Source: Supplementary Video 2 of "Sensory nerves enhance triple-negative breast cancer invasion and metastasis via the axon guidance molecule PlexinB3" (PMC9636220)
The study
The authors culture human triple-negative breast cancer cells with sensory neurons from the dorsal root ganglia (DRG) of adult female mice and study how the two cell types interact.

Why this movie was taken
It tests PlexinB3, a semaphorin receptor known from axon guidance, in the cancer cells. All cancer cells are MDA-MB-231 (231) expressing Cas9 and mCherry, shown in false green. Left column: Cas9-only control (231-Cas9); middle and right: PlexinB3 knocked down by CRISPR with one of two guide RNAs (sgPLXNB3 #1, #2). Top row: cancer cells alone on polylysine and laminin, fluorescence only. Bottom row: with DRG cells (+ DRG), green overlaid on a grey transmitted-light image; DRG cells carry no green label. Filming began 24 h after co-culture was set up, one image every 10 min for 16 h (clock at lower left of the first panel). Scale bar 100 µm.

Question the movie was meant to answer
Does lowering PlexinB3 in the cancer cells affect their movement or shape, alone or with DRG neurons?

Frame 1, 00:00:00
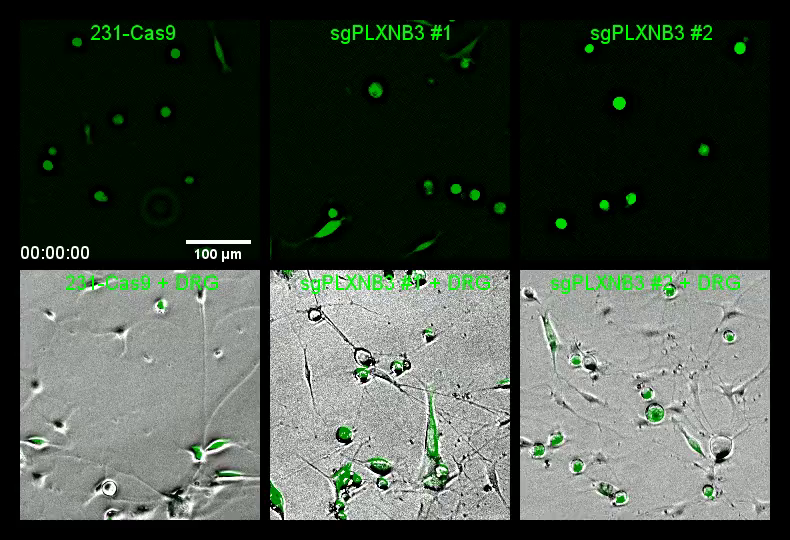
MDA-MB-231 cells are mesenchymal-like breast cancer cells that normally crawl by extending actin-rich protrusions, gripping laminin through integrins and pulling up the rear. Their mCherry reports where each cell is and its shape, not PlexinB3 level. In other systems, plexins bind semaphorins and act on small GTPases such as R-Ras, Rap and Rho, changing adhesion and the cytoskeleton; Sema5A is a known PlexinB3 ligand. The experiment asks whether cancer cells with less of this receptor spread or move differently, and whether neurons, a possible source of guidance cues and a physical track, alter the outcome.

Cultured alone, most control cells are rounded and only a couple are spindle-shaped, so a day after plating many are weakly spread. Guide #1 cells are mixed, and guide #2 cells are all round. With DRG cells, several control cells are elongated beside neurites and unlabelled cells; both knockdowns include spread and round cells, some touching large, round, probably neuronal cell bodies. Thin neurites cross the fields, and the slender unlabelled cells are probably glia or fibroblasts.

Rounding could mean poor adhesion, mitosis or dying cells. With few cells and uneven DRG density, this frame sets a baseline for shape but cannot show motility.

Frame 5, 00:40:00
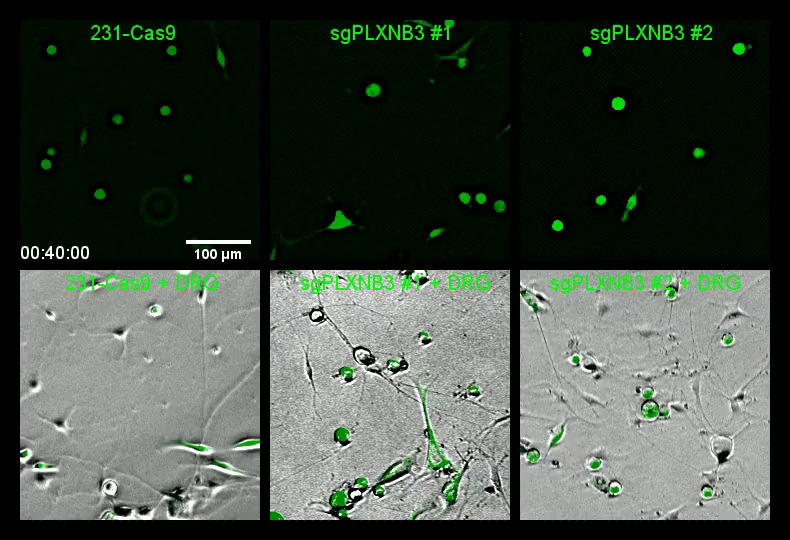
Cells with lowered PlexinB3 can still crawl and spread, so over this interval knockdown does not abolish either. With DRG cells, a guide #2 spindle travels roughly 70 µm and draws out a long, thin tail, as expected when the front advances before the rear lets go. Another leaves the side of a large neuronal body and shortens beside a big round cancer cell. A guide #1 cell keeps a fan-shaped tip at the neurites while its body shifts away, stretching the link between them. Two control cells that were touching separate in opposite directions along one line, perhaps through contact repulsion or as recent daughters.

Alone, a guide #2 cell turns from sphere to spindle, so at least some round cells are viable. Most others stay round. One guide #1 sphere leaves the field at tens of micrometres per 10 min, and a control sphere jumps similarly without protrusions. Both are probably loosely attached and drifting, so displacement alone would overstate active motility.

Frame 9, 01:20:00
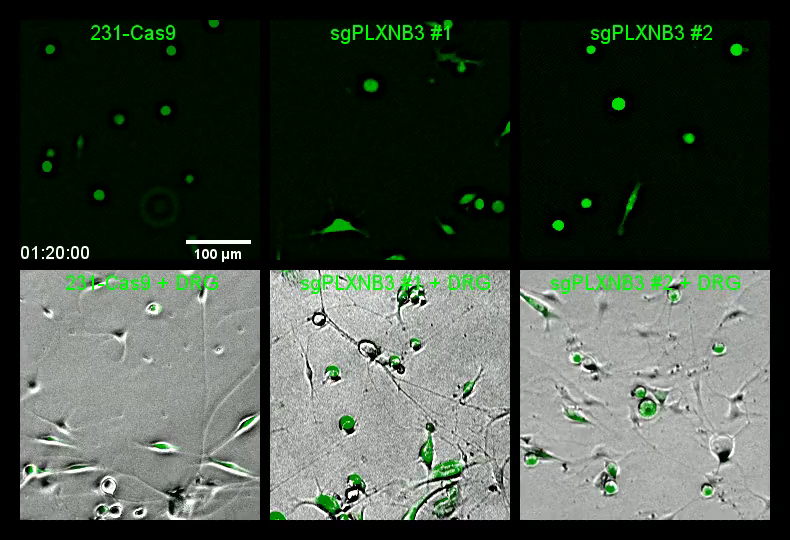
Cancer cells complete a crawling step here by freeing a stuck process, and guide #1 cells with lowered PlexinB3 can still do so. Among DRG cells, the stretched guide #1 cell holds its neurite attachment until 00:50, then by 01:00 pulls its process back roughly 70 µm and becomes compact and broad. This sudden recoil fits adhesions giving way under actomyosin tension. Its neighbour moves in and ends as a teardrop attached to a small round body, while a round guide #1 cell elongates.

The long-tailed guide #2 spindle stays stretched with DRG cells. A different guide #2 spindle there jumps almost 40 µm as it rounds by 00:50, then spreads again along a different axis; alone, a small guide #1 cell rounds and respreads much the same way. Both probably dismantled one polarity axis and built another.

Control spindles with DRG cells stay elongated, one travelling about 50 µm in 40 min. Most control cells alone remain round, whereas the guide #2 spindle lengthens and one guide #1 sphere spreads. Knockdown cells may switch shape more often, but too few are visible to judge.

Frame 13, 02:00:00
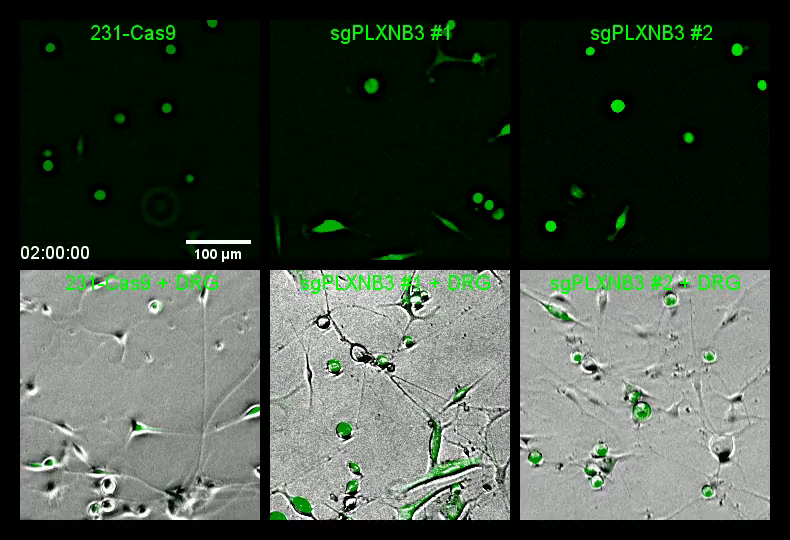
With neurites present, cancer cells keep moving at all PlexinB3 levels. One control spindle now shows clear front–rear polarity: its body advances about 35–40 µm with a broad front, while a thin tail still reaches back toward a neurite. Traction at the front is probably outpacing rear release. Another control leaves along the neurite-rich region.

A guide #2 spindle with DRG cells moves some 65 µm, rounds between 01:40 and 01:50, then joins a small cell cluster. It travels after rounding too, so part of that displacement may be weak attachment. Guide #1 cells with DRG cells instead elongate; the teardrop cell lengthens at the neurite junction, so the knockdown does not impose one shape.

Alone, a guide #2 sphere flattens within 10 min, its mCherry dimming as the cell probably thins, while its spindle neighbour shortens abruptly by 01:50. A guide #1 cell elongates and another rounds. Control cells alone stay nearly static, but their mostly unspread starting state prevents attributing the contrast to PlexinB3.

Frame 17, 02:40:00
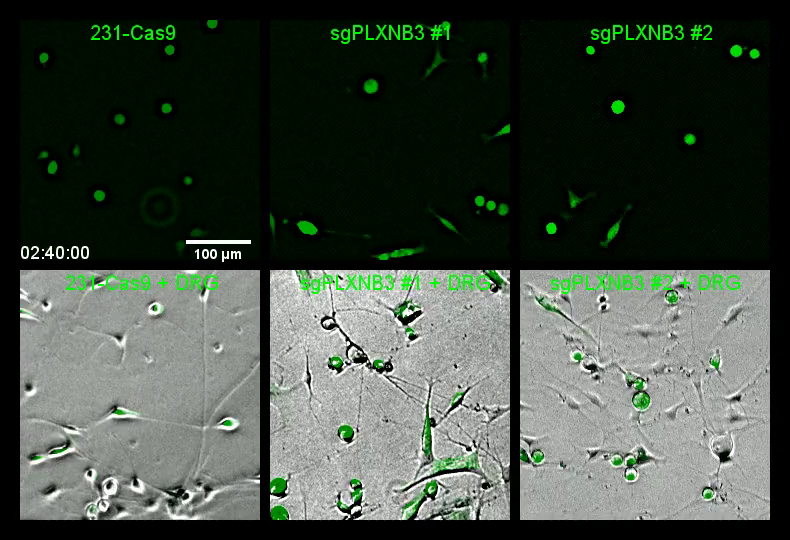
Knockdown cells can still build and sustain a long protrusion. Among DRG cells, the guide #1 cell at the neurite junction narrows and, from about 02:20, pushes a thin process roughly 50 µm past the junction, slightly forked at its tip by 02:40. This gradual advance suggests actin-driven extension, perhaps with a neurite as a track, though the alignment is not clear enough to show guidance. Nearby, another guide #1 cell rounds up within 20 min, through de-adhesion or mitotic entry.

The same front–rear mismatch appears with and without neurons. A control spindle with DRG cells advances about 40 µm while its tail stays tethered, and a guide #1 cell alone moves about 35 µm, drawing out a comparably long tail. Slow rear release is therefore not peculiar to either condition. A second control cell approaches the neurite bundle, becomes a teardrop by 02:20, then stalls.

Alone, a guide #2 cell spreads into several points, while one guide #2 sphere shifts about 50 µm without visible protrusions, probably drifting. A control sphere also deforms, so control cells alone are not all inert.

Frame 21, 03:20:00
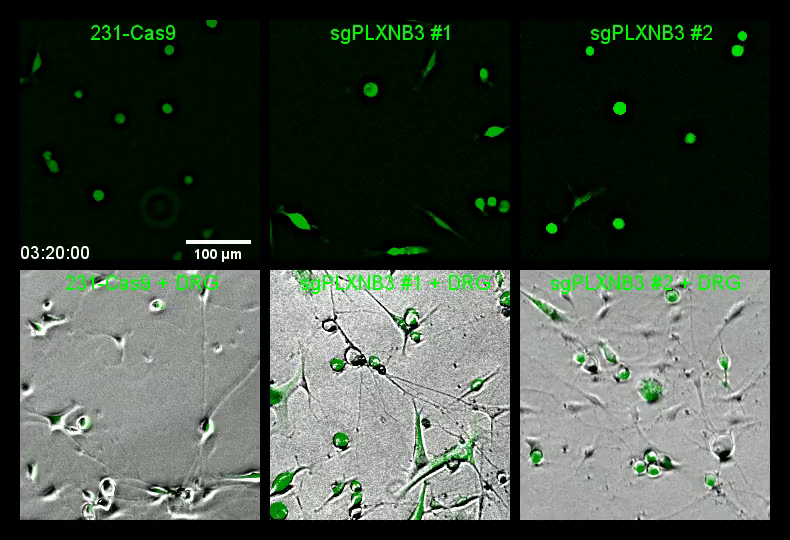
Rear release, the slow step noted earlier, now completes with and without PlexinB3 knockdown. Among DRG cells, the control spindle moves about 60 µm, loses its long tail between 03:00 and 03:10, then rounds beside another cell. A guide #1 cell alone and a guide #2 spindle with DRG cells also draw in their tails.

The control teardrop was only paused: by 03:10 it shifts about 35 µm onto the neurite it pointed to, then lengthens along it. Its attached tip probably pulled the body in. The guide #1 process at the neurite junction instead shortens by some 25 µm, so that extension was not stable.

With DRG cells, the large round guide #2 cell leaves its neighbours and its edge turns ragged, probably early spreading, though blebbing is possible. Alone, a guide #2 spindle rounds within 10 min, while a control sphere becomes a spindle by 03:10. Shape switching therefore is not confined to knockdown cells.

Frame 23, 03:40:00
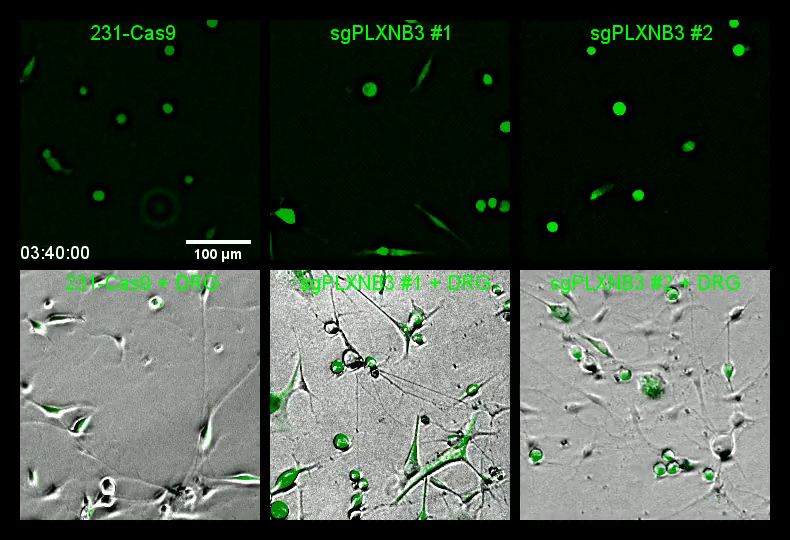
Rounding here looks like a brief pause between grips on the surface for some cancer cells. Among DRG cells, the control cell that had rounded after losing its tail flattens by 03:30 and is a spindle again beside its neighbour by 03:40. With no division seen, this fits recoil at rear release, followed by rebuilt adhesions and actin protrusions.

Guide #1 and #2 cells also remodel in both directions. With DRG cells, a round guide #1 cell in a small cluster becomes irregular and spreads, while a tapered one draws its tip back by roughly 20 µm. A guide #2 spindle shortens as another lengthens. Alone, a guide #1 cell rounds at the field edge while another extends thin processes from both ends, and the branched guide #2 cell retracts into a compact, one-sided shape.

A guide #2 sphere alone shifts about 50 µm without visible protrusions, again probably drifting. The large ragged guide #2 cell stays ragged, leaving spreading versus blebbing unresolved.

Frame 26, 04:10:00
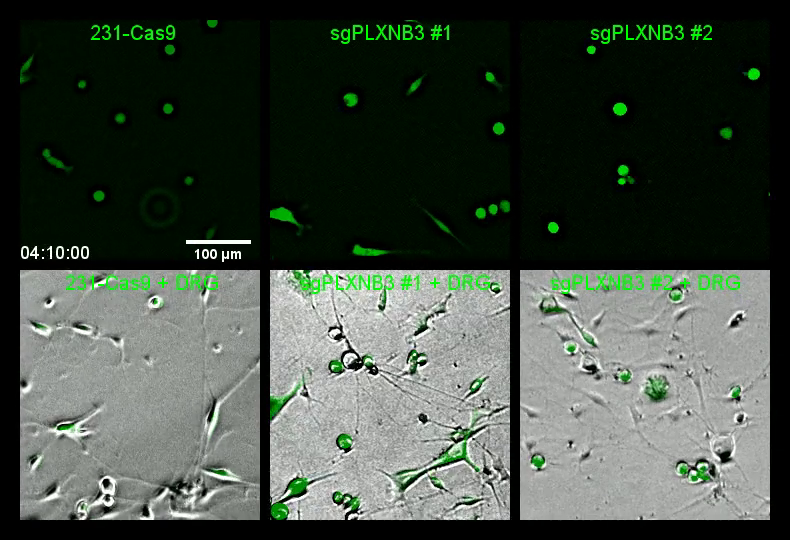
Adhesions give way at several sites in this interval, and guide #1 and #2 cells tolerate it differently. Among DRG cells, a clustered guide #1 cell loses a roughly 90 µm process by 03:50, which fits elastic recoil under actomyosin tension; a ragged, dimly mCherry-positive cell then spreads away from the round ones. A tall, tapered guide #1 cell also collapses toward its base within 10 min.

On the guide #2 side, a spindle beside a neurite rounds by 04:00 as the thread above it disappears, so it probably lost a tether. Four round cells gather near a large neuronal body, by attachment or drift.

Alone, a guide #2 spindle contracts between 04:00 and 04:10 into a small round body with an even smaller one beside it, both against its neighbour. Severe retraction that left a piece of its process behind is the simplest reading; fragmentation of a dying cell would look similar over one interval. A guide #1 cell instead exchanges two thin ends for a broad front and long tail.

Control spindles with DRG cells still move, one sliding onto its neighbour. Controls alone barely change.

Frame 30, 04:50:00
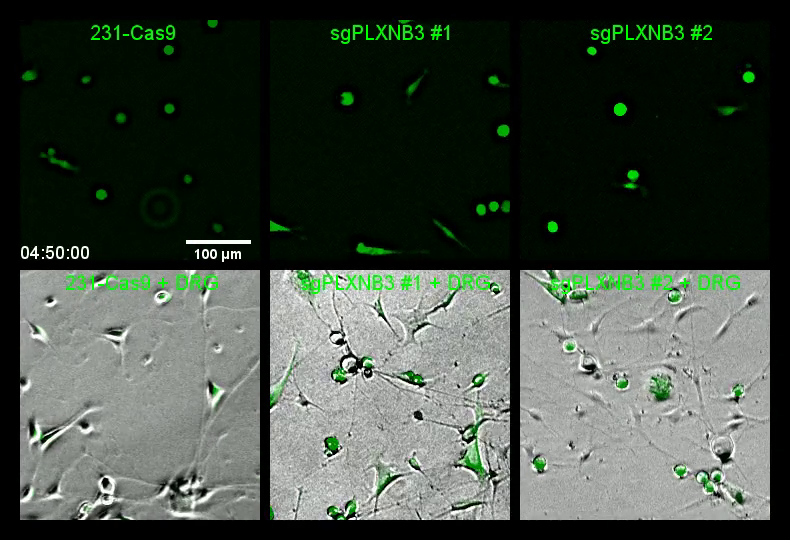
A bundle of neurites appears to give guide #1 cells something to grip and align on. Two or more rounded cells packed side by side settle onto the bundle by 04:20, then lengthen along it into a narrow spindle. This fits contact guidance: adhesions form where the neurite offers a surface, and actin protrusion follows its axis. Lowered PlexinB3 clearly does not prevent this.

Elsewhere among guide #1 cells with DRG cells, the bridge joining two large spread cells parts by 04:30; one becomes multi-pointed while the other narrows. The dim, ragged cell keeps flattening into a broad sheet, so it is viable. A round cell shrinks and gathers dark blebs or fragments, possibly dying.

The guide #2 cell alone that had contracted to a small body respreads by 04:50, sending thin processes to both sides of its round neighbour, so it survived the collapse. A nearby guide #2 sphere becomes a spindle in the last 10 min.

With DRG cells, a control spindle shortens against its neurite. Controls alone remain mostly round, and one edge spindle rounds.

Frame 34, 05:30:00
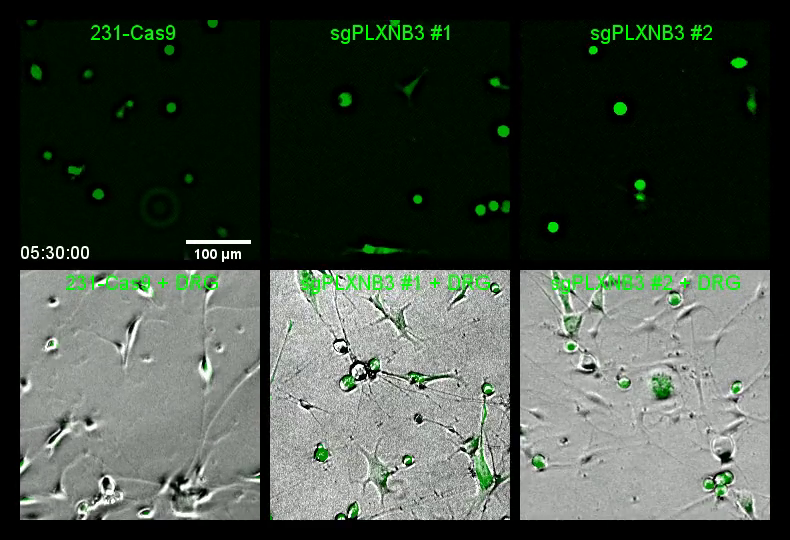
Rounding now seems to have more than one meaning. Among controls alone, a static sphere gives way by 05:10 to two adjacent, smaller bodies, and one is spreading by 05:30. This is the best candidate yet for a division followed by daughter re-adhesion, though there is no chromosome marker to confirm it. By contrast, a guide #1 spindle alone shortens, then appears as a rounded body roughly 100 µm away within 10 min, so it probably lost adhesion and drifted.

Contact guidance by neurites gains support: the guide #1 cell on the bundle pushes a process about 50 µm along it, away from the neuronal body. A control cell follows its own neurite, becoming a teardrop and shifting about 35–40 µm, mostly between 05:10 and 05:20. Neurite use is therefore shared.

With DRG cells, a guide #2 cell also advances from the cluster trailing long processes, while another, still round, joins the group by the neuronal body. Alone, a guide #2 spindle turns its axis by about 90°.

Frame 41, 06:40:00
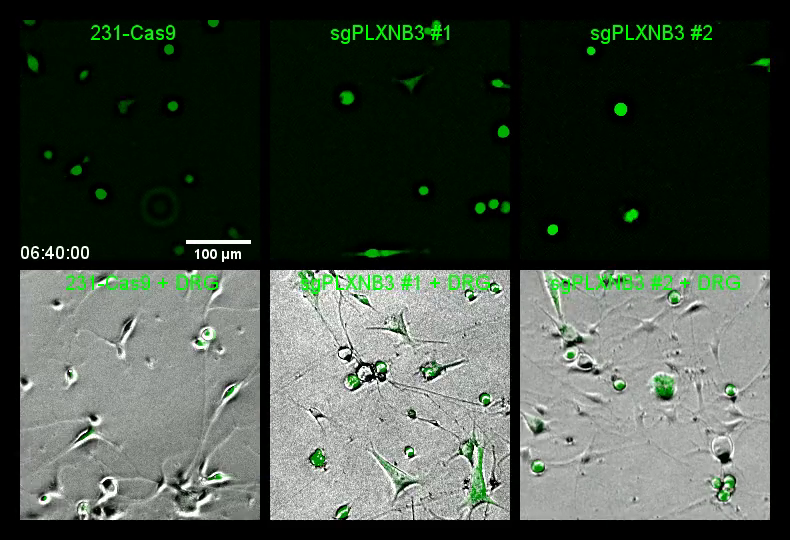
Alignment of cancer cells on neurites looks reversible here. Among DRG cells, the guide #1 cell on the bundle keeps its spindle until 05:40, loses its hold near the neuronal body by 05:50, then contracts into a ragged, compact body by 06:20. Its remaining process later swings off the bundle, so contact guidance lasted only while adhesions held. A tall guide #1 process nearby also withdraws, by some 50–60 µm between 06:00 and 06:40, while two other guide #1 cells draw out long, thin processes. Lowered PlexinB3 still permits both extension and recoil.

Beside control neurites, the teardrop lets go by 06:20: it rounds and jumps about 30 µm along its fibre, where an arriving spindle rounds against it by 06:40. A round cell entering at the field edge instead grips the oblique neurite and becomes a spindle within 20 min, so one neurite loses a crawler as another gains one.

Among controls alone, the suspected daughters become one dim, spread shape, weakening the division reading: overlapping daughters or one lobed cell would fit. The large guide #2 cell with DRG cells keeps a ragged edge, but its mCherry footprint is now about half again its 02:30 size, so it has probably spread slowly while blebbing at its margin.

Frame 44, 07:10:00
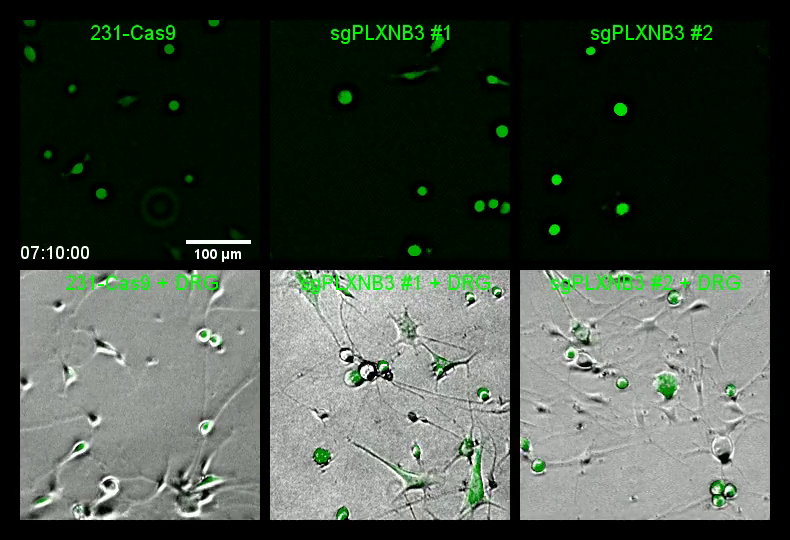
Recoil and respreading now occur in the same populations, so losing grip need not end motility. Among DRG cells, the guide #1 cell that contracted off the neurite bundle recovers: its ragged body flattens by 07:00 into a pointed cell with several thin processes, probably by rebuilding adhesions and actin protrusions. A large guide #1 neighbour also draws out a tapered process.

A guide #1 spindle alone shows what recoil can leave behind. It stays long until 07:00, then rounds within 10 min near its thin end, leaving a small mCherry-positive fragment at the old tip. That tip probably held while the rest released, tearing off a bit of cell.

A control spindle travels roughly 60 µm along its neurite, fastest in the last 10 min as it rounds, so crawling may have ended in recoil. Alone, one control cell extends two processes, while a guide #2 sphere enters without protrusions, probably drifting. With DRG cells, a guide #2 edge cell elongates, then rounds.

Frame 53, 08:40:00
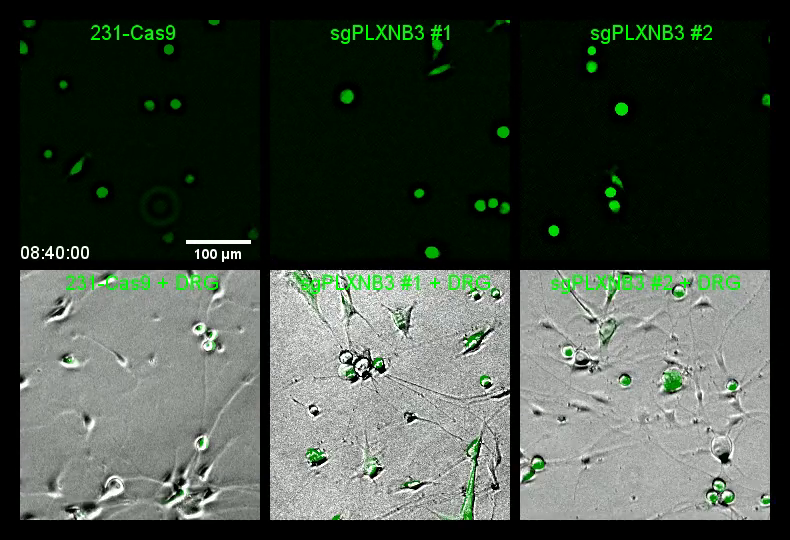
A control cell beside the neurites probably divides, the clearest candidate so far. It has stayed large, round and refractile against a smaller round partner since about 07:00. Between 08:30 and 08:40 two near-equal, smaller spheres roughly 30 µm apart take its place, and the small partner is still there. The group's total mCherry area hardly changes, which argues against a newcomer, though no chromosome marker confirms mitosis.

Losing a tether seems to free a guide #1 cell to move. Among DRG cells, the recovered cell stays linked by thin threads to a star-shaped neighbour at 07:20. By 07:40 the threads are gone and it is compact, then it elongates along a new axis and shifts about 60 µm by 08:40. The large guide #1 cell below stretches past 100 µm, then collapses into a ragged body by 08:30, as expected when one end loses grip under actomyosin tension.

A guide #2 cell from the cluster by the neuronal body becomes a spindle by 08:10 and moves away, leaving three. Alone, a guide #2 sphere travels about 80 µm without protrusions, then stops against a neighbour, so passive drift can also build clusters.

The spindle on the control neurite rounds by 08:40. Among controls alone, the dim spread cell lengthens and then rounds into one sphere, further weakening its division reading.

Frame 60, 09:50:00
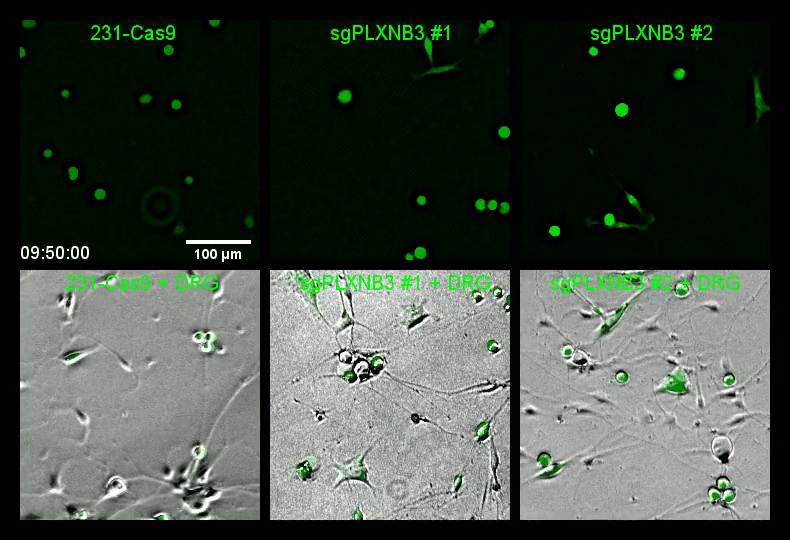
Lowering PlexinB3 does not stop cancer cells spreading without neurons. In the guide #2 group cultured alone, the small irregular cell becomes a spindle by 08:50, then advances about 45 µm and draws out a tail approaching 100 µm, again fitting slow rear release. Its round neighbour flattens between 09:00 and 09:20, and their processes meet. A separate guide #2 sphere travels about 130 µm without protrusions, probably drifting. A rounded guide #1 cell alone gains a much smaller round body at its side by 08:50, distinct by 09:10; unequal division, a shed fragment or an arriving neighbour are all possible.

With DRG cells, the ragged guide #2 cell pulls its edge out into an angular, pointed outline. A tall guide #1 cell loses a process over 100 µm long by 08:50, probably through contractile recoil, while the large one that had collapsed respreads into a broad star.

The control cell on its neurite respreads into a spindle by 08:50, then rounds again by 09:50, so rounding had not ended its attachment. Controls alone are now almost all round. Their last clear spindle contracts between 08:50 and 09:10 into one sphere, which begins to show two lobes at 09:50, possibly an early division.

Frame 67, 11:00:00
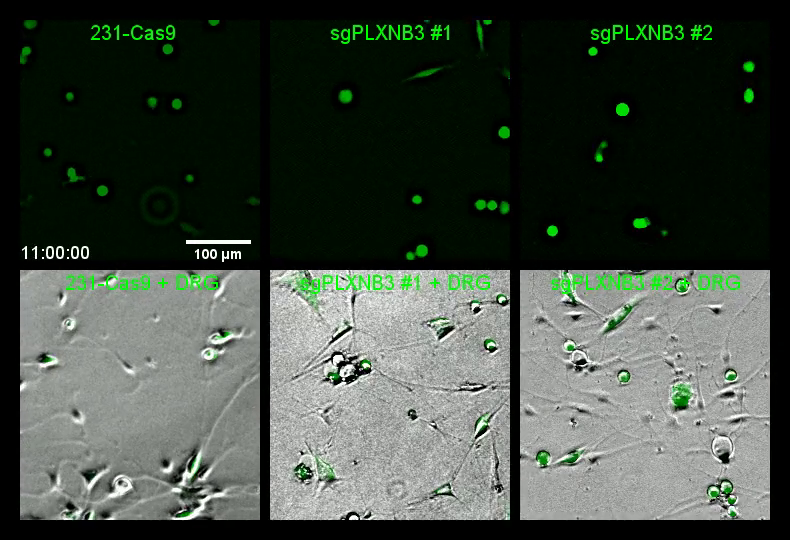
A cell's front can lose the tug-of-war with its tail. In the guide #2 group alone, the long-tailed spindle crawls on for almost 40 µm until 10:10, then its front lets go: it starts back by 10:20 and springs about 75 µm within the next 10 min, ending near its old tail tip. The rear adhesions were probably the stronger anchor, with actomyosin tension supplying the pull. Its neighbour's thin process also collapses, leaving a small mCherry-positive spot at the old tip, and the edge spindle rounds by 11:00. Guide #2 cells alone are now nearly all compact, as controls alone have mostly been, so shape at one moment says little about PlexinB3.

With DRG cells, the angular guide #2 cell draws its points in and looks ragged again by about 10:30, yet its footprint hardly shrinks, so it changes its edge while keeping its grip. A guide #1 star-shaped cell instead shifts about 40 µm to its ragged neighbour. Controls respread too: the neurite-bound cell lengthens along its track, and one of the clustered round cells elongates by 11:00. Among controls alone, the two-lobed body lengthens, and from 10:50 its lower lobe sends out processes while the upper stays round.

